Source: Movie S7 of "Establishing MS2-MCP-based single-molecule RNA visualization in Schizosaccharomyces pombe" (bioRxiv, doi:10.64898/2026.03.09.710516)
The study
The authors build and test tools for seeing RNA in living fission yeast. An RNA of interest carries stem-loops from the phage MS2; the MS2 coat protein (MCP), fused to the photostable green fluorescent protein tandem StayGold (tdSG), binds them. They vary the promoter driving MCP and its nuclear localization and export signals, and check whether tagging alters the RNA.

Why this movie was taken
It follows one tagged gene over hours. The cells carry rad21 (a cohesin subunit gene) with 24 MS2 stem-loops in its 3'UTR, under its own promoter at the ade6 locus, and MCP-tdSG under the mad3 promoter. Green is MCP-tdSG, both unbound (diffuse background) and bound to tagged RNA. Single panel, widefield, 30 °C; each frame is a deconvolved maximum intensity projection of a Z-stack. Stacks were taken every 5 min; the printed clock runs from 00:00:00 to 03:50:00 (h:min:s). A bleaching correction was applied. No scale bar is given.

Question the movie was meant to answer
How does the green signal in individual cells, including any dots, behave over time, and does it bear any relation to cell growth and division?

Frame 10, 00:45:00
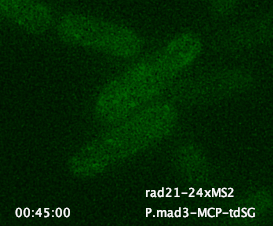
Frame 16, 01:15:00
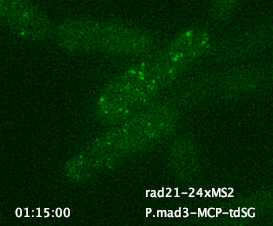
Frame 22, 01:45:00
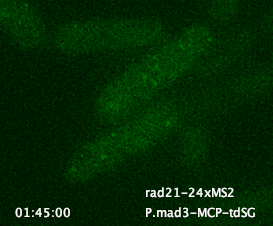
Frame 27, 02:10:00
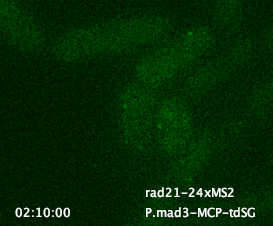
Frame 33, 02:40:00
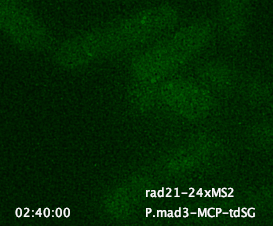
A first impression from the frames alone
Second, one-sided rise of rad21 puncta immediately before separation. Seen: the lower cell fell to a few dots by 1:45. At 1:50 many dots fill its inner half and only a few lie in the outer half; at 1:55 the hinged daughters keep that bias. The first pulse at 1:05-1:10 had spread through the whole rod. Known: after septum closure the two cytoplasms are separate. Inference: the two daughter nuclei may fire independent late bursts, giving sisters unequal rad21 mRNA at birth; a two-phase programme (mitosis, then G1/S) is also possible. The background predicts neither. The caution is focus: the upper cell and the outer daughter of the first pair also show a few dots at 1:55, so a better focal position may contribute, though it does not easily explain the bias within one cell.

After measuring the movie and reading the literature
Late, one-sided RNA rise before sister cells part
In one of four dividing fission yeast cells counted, tagged cohesin RNA that had almost gone reappeared within five minutes in only one of the two future daughters, which may mean that one sister nucleus made a late burst of RNA by itself.

The tests that would settle the mechanism cannot be run: this movie has no nuclear or septum marker and no raw Z-stack. What can be tested is whether the dots really return on one side. They do, in 1 of 4 cells counted.

Rad21 encodes a cohesin subunit whose mRNA peaks before fission yeast cells divide. In the lower cell the first pulse filled both halves (10/9 and 9/9 outer/inner), then fell to 5/1 at 1:45. Five minutes later there were 3/13, and the hinged daughters at 1:55 had 4 and 11. This is the most one-sided of 44 steps in three cells. It survives stricter thresholds and random axis shifts, but is weaker at permissive thresholds. The split at one frame is modest: p = 0.021 against equal halves, 0.12 allowing for the brighter inner half. The change is the stronger evidence.

Poor detection does not explain it. Artificial sharp dots were recovered 94-99% of the time in both halves at both frames, and had to be blurred to about twice the real width to be lost. The few inner dots seen just before were sharp. Still, the cell swings at 1:50, neighbouring dots brighten somewhat, and RNA outside the Z range cannot be excluded; I give focus about 20%.

My preferred cause, at 55%, is late RNA production by one sister nucleus after the septum closed. The kink at 1:50 and hinge at 1:55 agree. The supposed septum line is less firm: deep at frames 21 and 23 but within earlier noise at 20 and 22. One-sided jumps also happen at the start of the first pulse in two other cells (+9/-1 and +8/+2), 40-55 minutes before division, so a jump on one side does not prove separate compartments.

A fixed two-step programme is not supported: 3 of 4 cells show no comparable late rise. Two keep a mild late bias, in one case with a reversal, and the fourth shows none.

The paper reports a single pulse. Fig. 5C contains at least one curve that rebounds to 6-7 spots at +45 min just before division, matching this cell's timing though not identified, and smaller than my count. Fig. 5B has late dots mainly on one side of a faint mid-cell line. Neither is discussed. Weidemann 2023, by the same group, found highly variable rad21 late in the cycle in fixed cells. What is left as new is one live event, in one cell with an added gene copy. Counting smFISH dots and transcription sites in each sister of septated cells would decide.

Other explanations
1. Focus or tilt change revealing RNA already there: about 20%. For: outer end swings about 14 px between frames 22 and 23; edge fits sharper in the inner half at 23-25, though noisy; upper-cell dots brighten at frame 23 (top-5 peak 22.3 to 35.1). Against: artificial dots are lost only when blurred to sigma about 2.4-3 px (25-38% and 4-12% recovered in both frames), whereas the few inner dots really seen at frames 20-22 have sigma 0.9-1.8; upper-cell count did not rise (9 to 7). RNA outside the Z range cannot be excluded.
2. Late burst before complete closure, or uneven distribution of mobile RNAs: about 15%. For: uneven halves are seen in the first pulse too. Against: relocation alone cannot raise the total from 6 to 16; the bias is still there at 1:55.
3. Both nuclei active, with unequal decay or export: about 7%; not separable here.
4. Non-RNA puncta from stress or cell separation: about 3%. Dot width resembles that of other dots; no rad21 control without MS2 exists for this movie.
5. Second programme in every cell: not supported, 1 of 4.

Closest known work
Nearest opened: PMC10411910 (Weidemann 2023, passages; its fig. S15 not opened). Fixed smFISH; rad21 Fano factor reaches about 12 late in the cycle, and rpb1 and cdc13 vary more in the cytoplasm of binucleate cells. Same: noisy rad21 RNA near division. Left as new: in a living cell, a second rise after the main pulse, limited to one future daughter, in 1 cell.
PMC13380965 (opened, passages): published version of the source; single-peak claim, no sister comparison.
PMC8360590 (not opened, abstract): nuclei can act autonomously in a shared cytoplasm; modelled, different organism.
PMC2726434 (not opened, abstract): feedback confines the MBF G1/S wave in S. pombe; background only.
PMC4232767 (not opened, abstract): asymmetric inheritance of cytoophidia by S. pombe sisters; different cargo.
No paper comparing rad21 RNA between septated sisters was found in 9 title/abstract searches; weak evidence of absence.

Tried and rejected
Thresholds 7 and 9 admit noise; 13-18 set from quiet frames. Edge-width fits as a focus measure were too noisy (two values of 9 px), so artificial dots were used instead. Duplicate or spliced frames: consecutive frames differ by 5.4-7.1 grey levels; maximum 164, no saturation. Bleach correction or scaling is global, and the mean changes only 40.4 to 41.0 between frames 22 and 23.
Other cells, all counts: upper cell frames 19-26 outer/inner 4/9, 5/6, 5/3, 3/6, 2/5, 2/6, 3/6, 1/1: mild bias, no second rise. Top-left daughter frames 36-43 left/right 10/5, 7/6, 2/4, 6/3, 3/1, 4/0, 2/0, 1/1: bias reverses at 38, small bump at 39 (+4/-1). Top-left mother frames 1-7: 10/8, 9/9, 9/5, 7/6, 7/4, 3/2, 2/4: steady fall, no late bias; the cell is cut by the image border, so its halves are approximate.

